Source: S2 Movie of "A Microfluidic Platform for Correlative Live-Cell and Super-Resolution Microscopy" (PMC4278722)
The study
The authors build a microfluidic chip with automated fluid delivery, so that cultured mammalian cells can be filmed live, fixed and immunostained on the microscope, then imaged by STORM super-resolution microscopy. They use it to study mitochondria.

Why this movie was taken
It is an example of individual mitochondria followed through one such experiment. Cells are BS-C-1 (African green monkey kidney); whether this cell is wild type or from the GFP-tubulin line is not stated. Left panel: widefield epifluorescence of mitochondria, labelled live with MitoTracker Orange (grey scale, bright = dye); its printed label reads "Live-cell" and later "Fixation", when fixative is delivered by computer control. Right panel: STORM image of the same mitochondria after fixation, immunostained for the outer-membrane protein Tom20; white dots are localized molecules. The same STORM image is shown in the first and last frames. Live imaging lasted 30 s before fixation, acquired at 10 or 20 frames per second; playback is sped up 5X. No clock or scale bar is visible in the frames checked.

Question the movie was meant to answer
What do individual mitochondria do over time before and during fixation, and how does their live image relate to their STORM image?

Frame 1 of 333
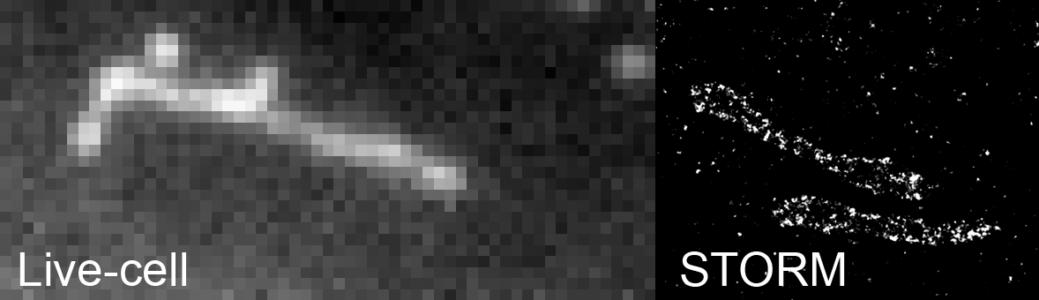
Mitochondria in a BS-C-1 cell are tubes bounded by two membranes, the inner one holding the voltage that drives ATP synthesis. In cultured cells generally, kinesin and dynein haul them along microtubules, while mitofusins and OPA1 fuse them and Drp1 divides them. MitoTracker Orange enters living mitochondria largely because of that voltage, so it marks their interior; Tom20, an import receptor, marks the outer membrane. The experiment follows these organelles alive, stops them with fixative, then maps Tom20 on the same ones.

At the start, the mitochondria are alive and have taken up dye, consistent with energized inner membranes. They form what looks like one long filament with a sharply bent end and a short side projection midway, with small round bodies nearby that may be fragments or tubules seen end-on. Just beyond the projection the dye signal weakens. This could be a thin stretch of one continuous mitochondrion, or a junction where two meet or overlap; widefield resolution cannot tell them apart.

The STORM endpoint already shows two separate, staggered mitochondria, their Tom20 concentrated along the edges in places, as expected for an outer-membrane protein. The live filament must therefore rearrange before its structure is locked, by division or by two neighbours sliding apart.

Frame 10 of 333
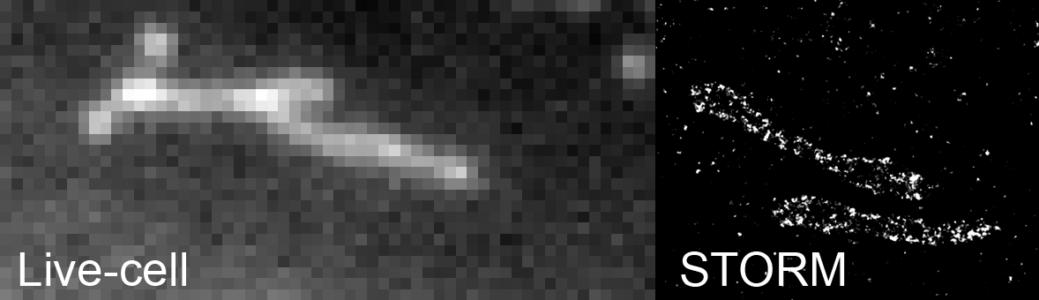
The mitochondrion with the bent end is changing shape along its length, probably being pulled along a microtubule. Its side projection first lies back toward the neighbouring segment and then lengthens into a clear arm pointing away from the hook. Over the same interval, the bend shifts toward that arm and the hook shortens and opens out. A leading tip that advances while the tail is drawn in is what a motor pulling near the tip would produce, although no motor or microtubule is visible here.

This favours one reading of the earlier ambiguous junction: the projection may be the free end of one mitochondrion crossing a second, whose far tip only wavers slightly. The staggered pair in the STORM endpoint fits that. A true branch being drawn out of a continuous organelle remains possible, and no separation has occurred yet. The small body near the bend keeps a faint link to it, either a thin tubule or blur between close neighbours.

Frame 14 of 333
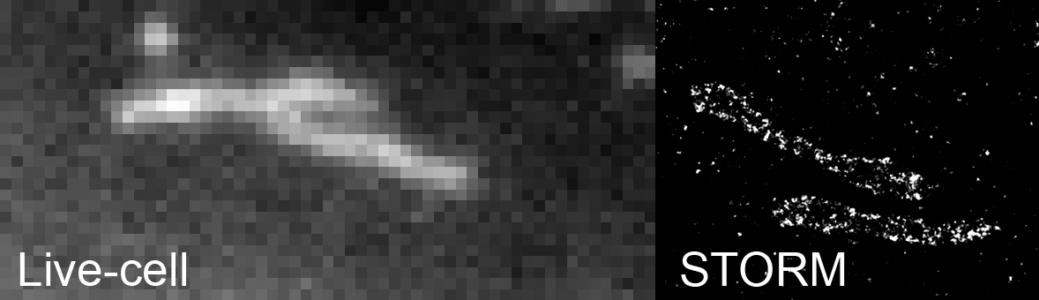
The hooked mitochondrion is now travelling as a unit past its neighbour. Its free arm advances away from the hook, the dye-rich patch near the rear shifts the same way by a similar distance, and the trailing tip is drawn in as the bend flattens. A slack tail straightening behind an advancing front suggests pulling from ahead, probably by motors on a microtubule; pushing from the rear would more likely have kept or deepened the bend.

The second mitochondrion stays almost still, its far tip nearly fixed, while a dimmer gap opens between it and the arm. This strengthens the view of two organelles sliding past each other. A real branch point that moves or stretches is not excluded, because their signals still merge where they meet.

The small round body stays put while the dye-rich patch slides beyond it, and their link fades to a faint haze. It is therefore probably a separate mitochondrion, and the earlier link mostly blur, although a very thin tether could escape detection.

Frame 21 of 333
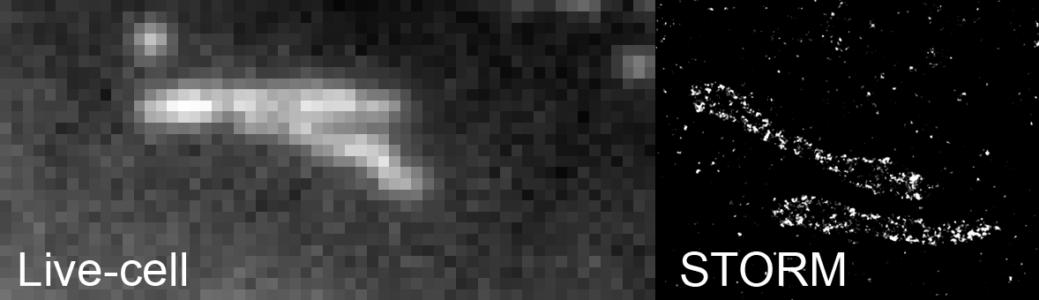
The second mitochondrion, nearly still until now, has started to move, and it goes opposite to its neighbour. Its far tip draws back quickly at first and more slowly later, while its outer part tilts into a steeper kink. Its inner portion seems to slide back beneath the formerly hooked mitochondrion, so the overlap lengthens. Meanwhile, the first mitochondrion keeps advancing, its arm tip and tail moving the same way by similar amounts.

Opposite motion further favours two separate organelles: simply dragging a connected side branch should carry it along with the puller. A branched organelle shortening one limb and moving its junction could still look similar. Kinesin and dynein, or motors on oppositely oriented microtubules, could drive the two directions. The kink may mark drag or an attachment resisting the retreat, though tilting in depth could exaggerate the shortening.

The pair now overlaps more than in the STORM endpoint, so more rearrangement must precede the fixed state.

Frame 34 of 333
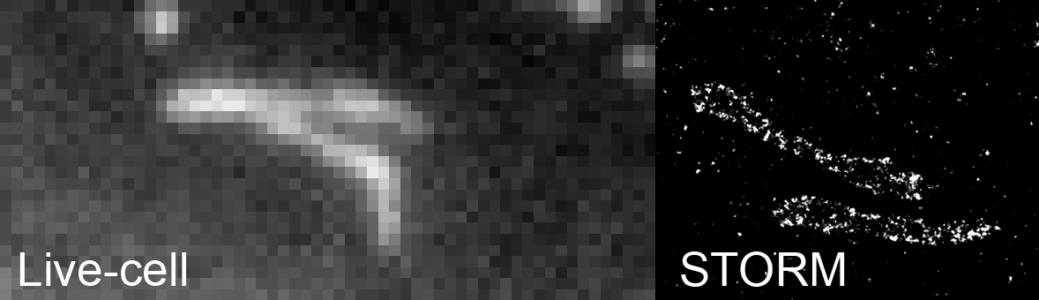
The second mitochondrion is redirecting its outer end: its far limb swings sharply away from its neighbour, then lengthens more slowly, while the bend stays nearly in place. An end pulled onto a crossing microtubule could produce this, with the bend acting as a pivot, perhaps held by a tether or a motor engaged on the original track. Local recoil or a swinging microtubule is also possible. The turn reverses the tip's earlier retreat, so motion along the original line did not simply continue.

The first mitochondrion's arm and the rear tip of the pair nearly pause during the fast swing, then advance together by similar amounts. However, the rear now runs more smoothly into the bent limb than into the arm, so my earlier assignment of rear and arm to one organelle is less secure. Because the bent limb also lengthens while the rear advances, either mitochondrion could own that rear. Their signals still merge, and no separation or division is visible.

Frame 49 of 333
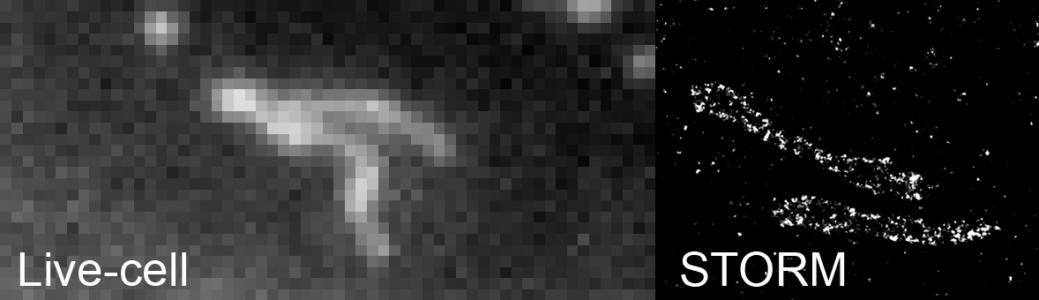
The two mitochondria are becoming easier to tell apart as they rearrange. The shared rear moves forward, quickly at first and then slowly, and farther than the arm's tip, while the arm curves more strongly. The rear is therefore not simply being towed rigidly; slack may be taken up, or the arm may be following a curved track.

The merged rear now resolves into a dye-rich tip and a second, offset dye-rich patch. The tip continues more clearly into the arm, which partly restores my earlier assignment; the offset patch may be the second mitochondrion's inner end, or just an overlap.

The bend of the second mitochondrion shifts back toward the rear while its outer tip stays nearly in place and the limb becomes wavy. This weakens the idea of a fixed pivot. Its stretch between the offset patch and the limb shortens and dims, which could reflect thinning, tilting in depth, or early constriction. Faint signal still bridges it, so there is no evidence of division.

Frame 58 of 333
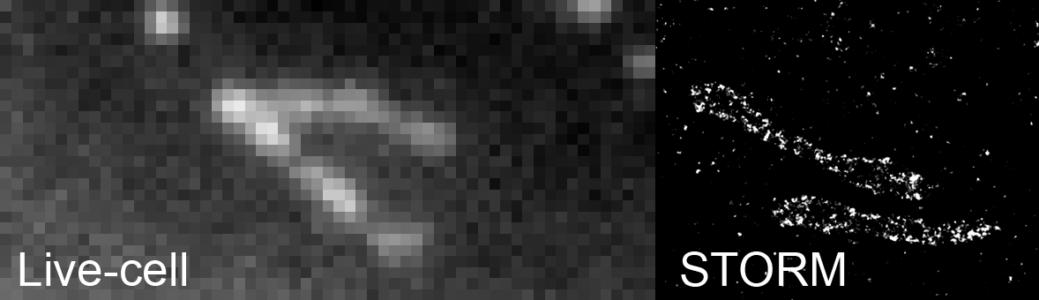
The second mitochondrion is pulling straight. Its sharp bend opens quickly at first as the outer tip swings toward its neighbour's arm, then more slowly until the limb lies almost in line with the offset patch. The arm tip and shared rear move little, so this is mainly a local change. Tension from a motor near the outer tip could take up slack this way; release of whatever held the bend is also possible. The tip finishes as a short sideways foot, perhaps following a crossing microtubule.

As the limb straightens, the fork between the two organelles opens back toward the rear, consistent with neighbours peeling apart or a branch point sliding. The offset patch now leads straight into the rear, so it is less likely to be a free inner end than I suggested.

Dye-rich segments along the limb are separated by dimmer stretches, possibly tension-induced beading or differences in depth. Faint signal still bridges them, so division is not shown.

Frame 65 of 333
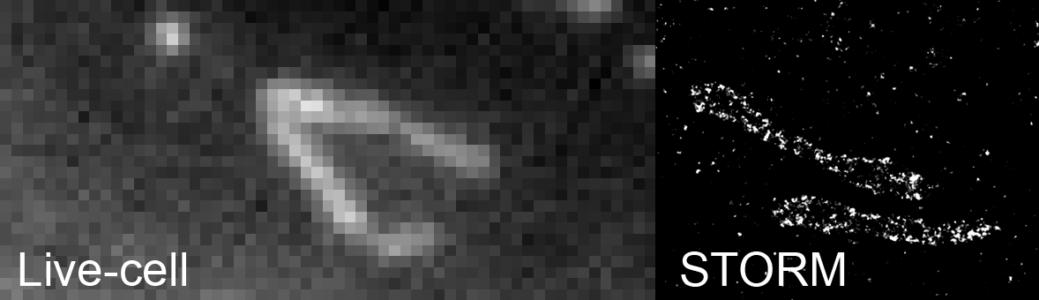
The first mitochondrion surges forward and then nearly pauses. Its arm and rear travel the same way by similar amounts, keeping the arm's length roughly constant, as expected if it is hauled as a unit along a track. The second mitochondrion's inner end is carried with it, while its outer bend stays nearly put and the foot lengthens slightly. The limb therefore pivots to a steeper angle and shortens. This shared movement implies a physical link at the rear: adhesion, fusion or original continuity.

The dim gap in the limb fills as it shortens, so early constriction, which I raised earlier, now looks unlikely. Relaxation of a stretched thin region is more probable, with dye-filled matrix spreading back, though a change in depth could contribute.

The offset patch disappears and the fork reaches the very rear, leaving a V. The pair could be one sharply folded mitochondrion or two joined at their ends, so my two-organelle reading is weaker. The STORM endpoint still requires this connection to part.

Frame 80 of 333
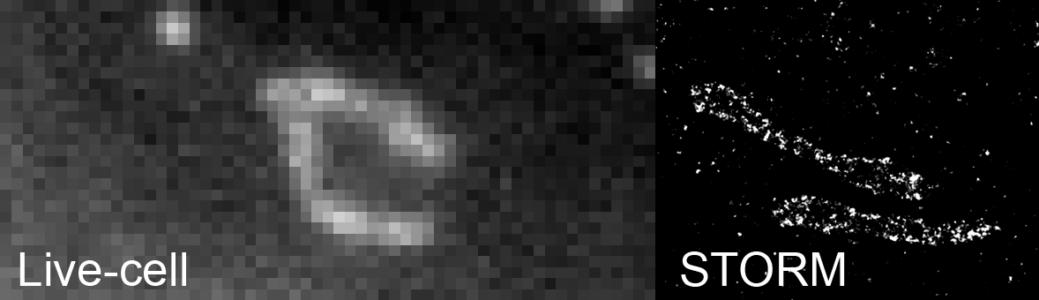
The first mitochondrion reverses: its arm tip draws back slowly at first, then faster, while the rear hardly moves. The arm shortens, bows outward and becomes dye-rich near its tip. A motor switching direction near the tip could compress the arm against an anchored rear; elastic recoil after the earlier pull is another possibility. The richer signal could come from matrix crowding into a shorter segment or from the end tilting in depth.

The second mitochondrion's bend shifts toward the rear in the same faster phase. Its limb shortens while its foot lengthens, with the outer tip almost in place and overall length changing little. The bend is thus mostly travelling along the organelle, perhaps as more of it aligns with a new track, rather than the organelle growing.

The limb now meets the first mitochondrion slightly inside its rear tip, leaving a short stub beyond. This weakens my suggestion of one sharply folded organelle and favours a side junction or overlap. Signal still bridges them, so separation is not shown.

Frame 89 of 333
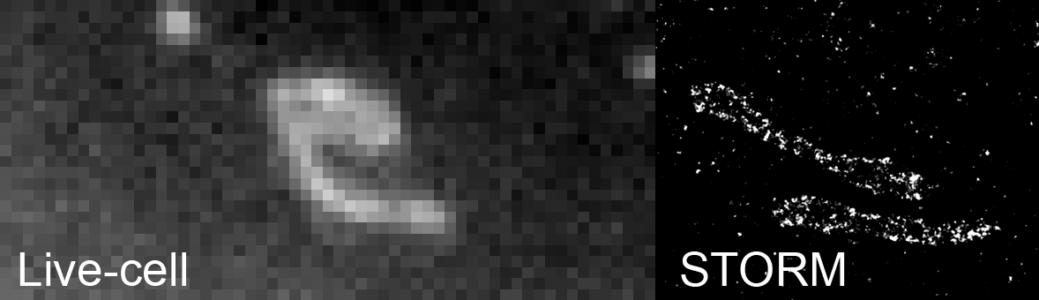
The first mitochondrion keeps retracting, fastest midway through the interval, and folds up as it does so. Its arm tip draws toward a nearly stationary rear, then turns inward toward the second mitochondrion, leaving a short, broad, hooked arm. A motor pulling the tip rearward could buckle the tubule this way. Tight folding now explains the earlier shortening better than matrix crowding alone, although tilting in depth could add to it.

The second mitochondrion moves its outer tip back first, and its limb bows outward as if compressed. The tip then reverses and advances beyond its starting point, pulling the bend into a smooth curve. This looks like opposing pulls alternating, perhaps between kinesin and dynein, which is a guess. The bend dims during the retreat and refills as the tip advances, so that dimming was not division.

The two still merge at the rear. The STORM endpoint shows both extended, so the folded arm must open out again.

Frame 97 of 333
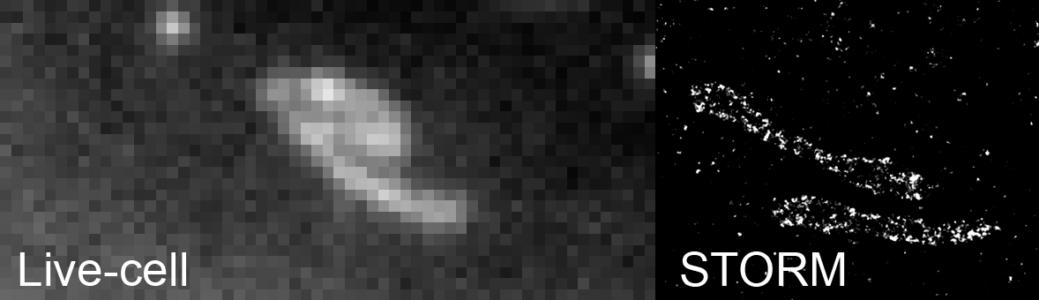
The second mitochondrion is being pulled nearly straight. Its curved limb swings toward the first mitochondrion, fastest early in the interval and only slightly afterward, while its outer tip creeps forward. Removing a bend as the tip advances continues the pull suggested earlier, probably a motor near the tip taking up slack against an inner end that barely moves. A sideways push from a shifting microtubule could do the same.

The first mitochondrion stays compactly folded, with its hooked end nearly in place. The limb therefore closes the open space between them, and their dye signals now merge along much of its inner half. This close apposition could allow fusion, but widefield blur alone would merge such near neighbours, so no fusion is shown.

A dye-rich patch where the limb meets the fold lies offset from the first mitochondrion's own bright region, modestly supporting side-by-side overlap rather than one folded organelle. Their rear connection remains unresolved, and no division is visible.

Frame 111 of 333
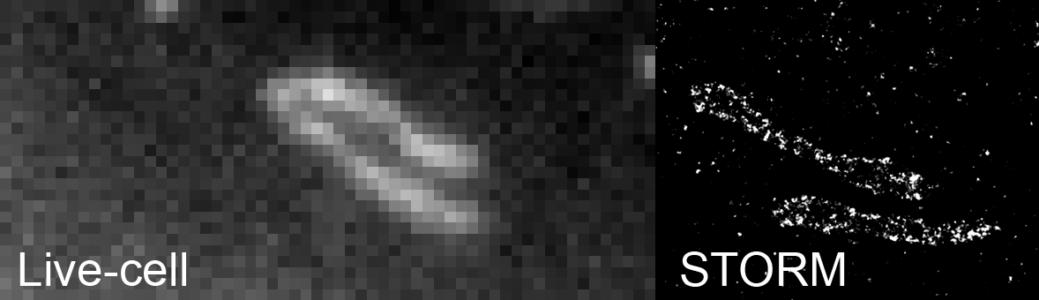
The first mitochondrion unfolds and re-extends. After a brief hold, its hooked end moves away from the nearly stationary rear. The compact, dye-rich tip draws out into a longer arm, consistent with a motor near the tip pulling forward again, though elastic unbending could contribute. Such quick reopening supports folding as the cause of the earlier shortening and brings the organelle closer to its STORM shape.

The second mitochondrion's outer tip draws back slightly, then advances, while its sideways foot swings into line with the limb. A gap opens between the two bodies, so their recent close contact did not produce lasting fusion along that stretch. The limb's inner part dims and then refills, so that dimming was not division.

The rear stub is no longer distinct, and the pair forms a narrow hairpin. This revives the possibility of one folded organelle or two joined at their ends, which I had weakened. Meanwhile, the small round body moves abruptly away while the rear stays put, further evidence that it is separate.

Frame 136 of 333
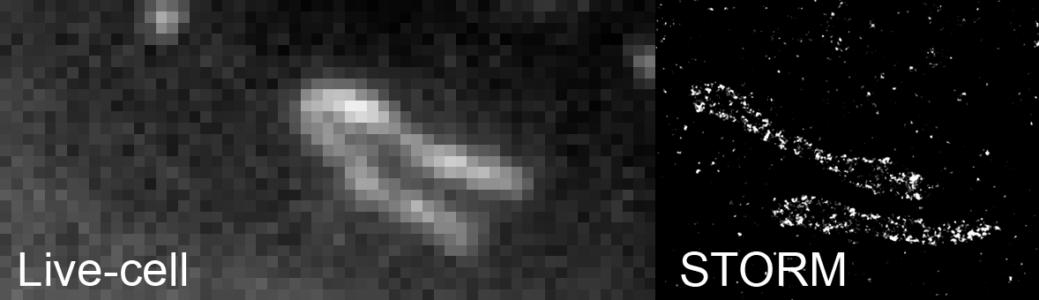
The first mitochondrion advances in two steps. Its arm lengthens while the shared rear stays nearly put, then the rear catches up as the tip moves on in smaller, less regular steps. Motors pulling near the tip would stretch the tubule until tension draws the rear after it. As the rear is drawn in, dye signal concentrates there and in the outer arm, leaving a dimmer, narrower stretch between them. This could be matrix redistribution, thinning or a change in depth; it stays bridged, so it is not division.

The second mitochondrion's tip draws back, advances, then swings away from the arm, while a bend re-forms in its limb. The overall reversal, while its neighbour extends, shows the two outer ends are driven independently, probably by separate motors or tracks.

The rear remains a closed hairpin, so their connection is still unresolved. The arm now leads the second tip, whereas the lower mitochondrion leads in the STORM endpoint. If identities hold, parting must be accompanied by sliding the opposite way.

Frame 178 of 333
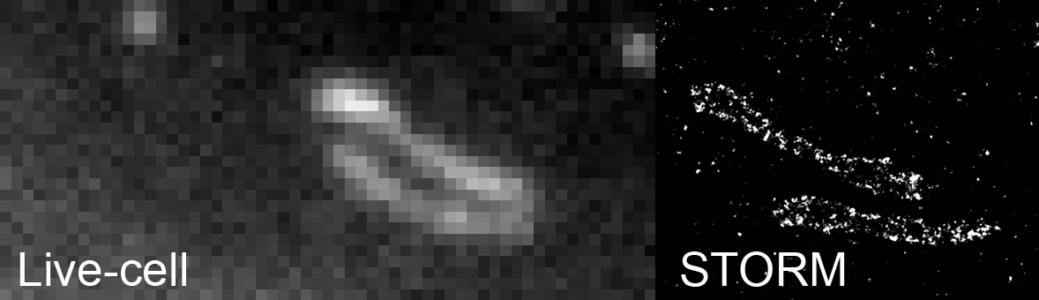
The pair comes apart at the rear. For most of this interval the link closing the hairpin keeps a steady dye signal. Then, within about the last second, it fades to roughly a quarter of its earlier strength while the second mitochondrion's limb also dims slightly. A gap opens between the first's dye-rich rear and the second's inner end, which shifts forward. The second's outer tip moves forward in the same step, after an early swing toward the arm and a long near-pause. It therefore moves largely as a unit, as expected when a taut organelle is released under a pull from ahead, probably by a motor.

The gradual fading suggests the link was drawn thin before giving way. A continuous tubule stretched toward division could do this: in other cells, kinesin-generated tension pulls out thin mitochondrial tubules that then detach with the help of Drp1 (PMC10998583). Two adhering or overlapping neighbours slipping apart would also lose their shared signal gradually, so neither is established. Faint signal remains, and the gap needs to last to be convincing.

The second's forward slide supplies the staggering I said was still needed and moves the pair toward the STORM endpoint. Its outer tip now reaches the arm's end, where their signals merge; that may be contact, overlap or blur, not demonstrated fusion.

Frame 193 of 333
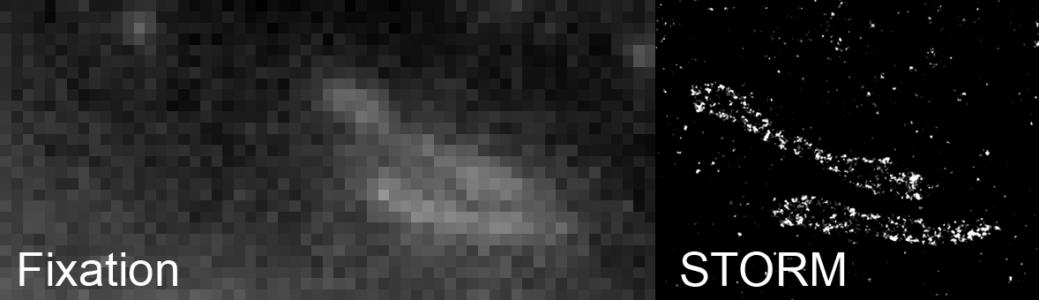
The two mitochondria stay parted as fixation begins: the last faint bridge at the rear is lost within a few frames and does not return, so the gap was not a momentary fluctuation. The second slides forward quickly, nearly pauses, then advances again; its inner end and outer tip move the same way, carrying the tip beyond its neighbour's arm. Motor-driven sliding as a unit fits this, and it produces the stagger of the STORM endpoint. Later, the first draws its rear in and straightens, while that dye-rich end abruptly dims, possibly through unfolding, matrix redistribution or tilting in depth. Division and detachment of neighbours both remain possible, and signals still blur together near the arm's end.

When the label changes to "Fixation", both organelles are still sharp and bright. One frame later, they and the small bodies together lose about half their peak signal, and haze spreads beyond them. So sudden and shared a change, with light spreading outward, points mainly to a focus jump as fluid is delivered. Fixative could also collapse the inner-membrane voltage and release weakly held dye, but this dimming does not show it. Crosslinking should now halt motors, but arrest is not yet shown.

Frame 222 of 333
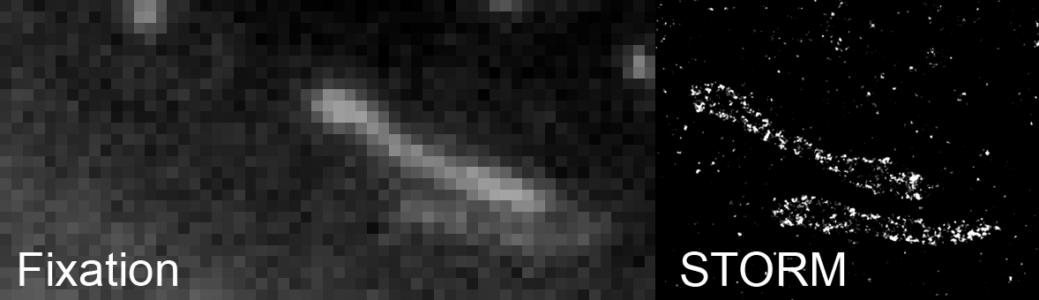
Fixation appears to be bringing the first mitochondrion to a halt: once its image sharpens, it holds almost the same straight outline and matches its Tom20 STORM image closely in length and shape. Fixative crosslinks would be expected to stop motors and stiffen the tubule, though this short stillness could also be a pause.

Both organelles first blur into a haze and then return, with the first mitochondrion and the small bodies regaining bright signal. The sharp dimming I noted was therefore mostly a focus change during fluid delivery, not wholesale dye release or depolarization.

The second mitochondrion's inner end shifts slightly forward before seeming to settle near its STORM position, so it probably slid a little more before arrest, although changing focus could contribute. It stays dim and broad, and fades further beside its sharp neighbour. It may lie at another depth or be losing dye. A dark strip now separates much of the pair, so they look like two organelles, but earlier division versus detachment remains unresolved.

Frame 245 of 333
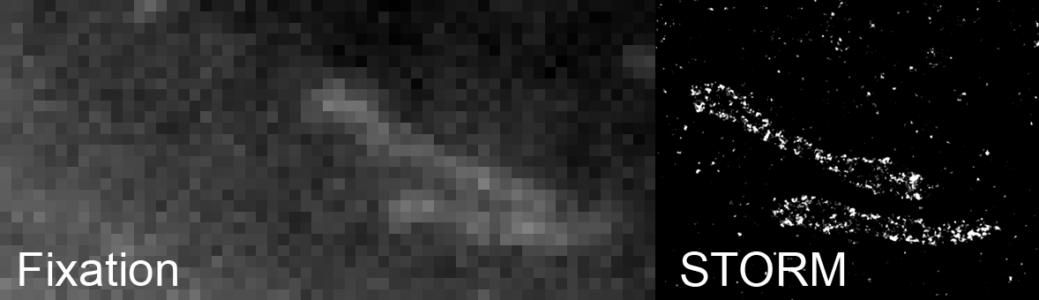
Both mitochondria now appear arrested. They hold the same positions and staggered arrangement throughout this interval, with no bending, sliding or tip advance beyond flicker and a slight shift, whereas alive they reshaped repeatedly. Crosslinking of motors, tracks and membranes is the likely cause. The longer stillness makes my alternative of a brief pause less likely, and both outlines match the Tom20 STORM pair.

The first mitochondrion now probably loses dye. Over about the first 2 s of the interval its signal falls by nearly half and then stays low, although it hardly broadens; defocus alone would have spread the light rather than removed it. The small bodies fade too, and the surrounding haze begins to rise. Unbound dye escaping as fixation abolishes the inner-membrane voltage would explain all three. In HeLa cells, glutaraldehyde fixation likewise left only about half the signal of a related MitoTracker in mitochondria and raised the background (PMC11087744). This is the loss that the earlier focus jump had not shown.

The second's inner end becomes clearer meanwhile, so a small focus shift toward it probably accompanies the dye loss, and its earlier dimness more likely reflected a different depth. It is now a distinct free end beside its neighbour, supporting two separate organelles, though blur still joins their signals farther out.

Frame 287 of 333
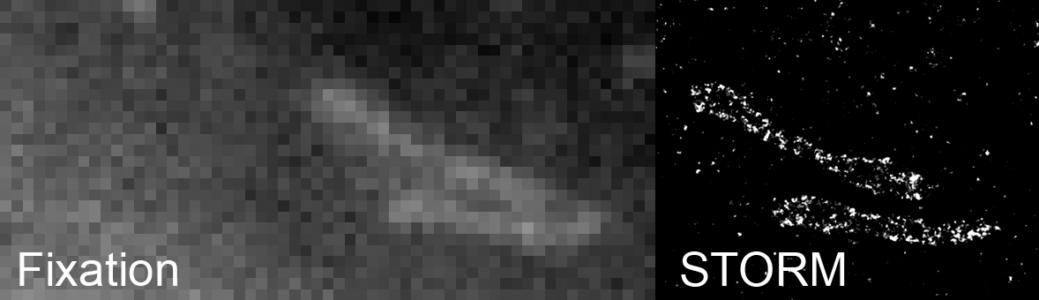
Both mitochondria remain arrested. Their ends, bends and stagger hold still through this interval and still match the Tom20 STORM pair, which further weakens the idea of a brief pause between motor runs. The fixed cell is now keeping the arrangement that the antibody will later map.

The slow change is around them: diffuse dye signal keeps rising, most clearly toward the side where haze was already brightest, while both organelles stay visible and about equally sharp. Simple defocus should have blurred them too, so this modestly favours dye leaking from mitochondria as the membrane voltage is lost, perhaps from a thicker, mitochondria-rich region nearby. Out-of-focus light from that region could still contribute. The dye left in the pair fits MitoTracker Orange's known ability to bind thiols on mitochondrial proteins, which helps it survive fixation.

The second mitochondrion's outer half is slightly clearer and a darker strip shows along part of the gap, again consistent with two neighbours; how they parted remains unresolved.

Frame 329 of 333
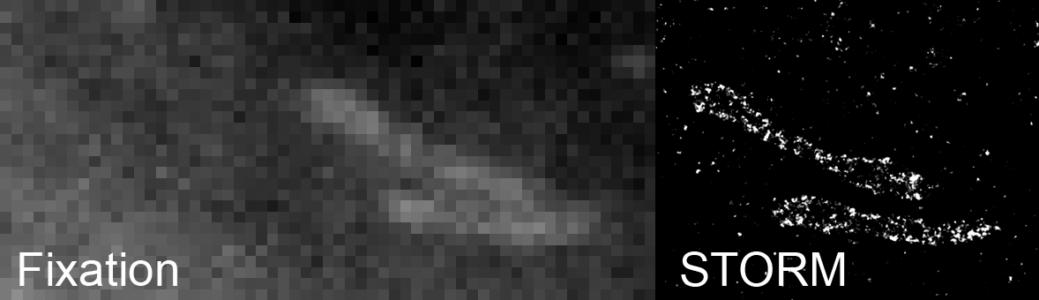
Both mitochondria remain locked in place: their ends, bends and stagger do not change and still match the Tom20 STORM pair. Crosslinking therefore appears to have preserved the arrangement reached around fixation, so the STORM map can be read as the endpoint of the live sliding and parting.

The diffuse signal beside them now slowly falls, reversing the rise I described, while the pair keeps roughly the same contrast. Loosely held dye may be diffusing away or bleaching, leaving mainly the protein-bound dye inside the organelles. A slow focus change in the neighbouring thicker region could also make this haze rise and fall. It would not explain why the first mitochondrion earlier lost nearly half its signal without broadening, so dye leakage remains the better reading, although the source of the haze is uncertain.

The dye still merges the pair's outer parts, whereas Tom20 outlines two separate bodies with clear space between them. This supports two organelles at the endpoint, but cannot tell whether they arose by division or were neighbours that detached.

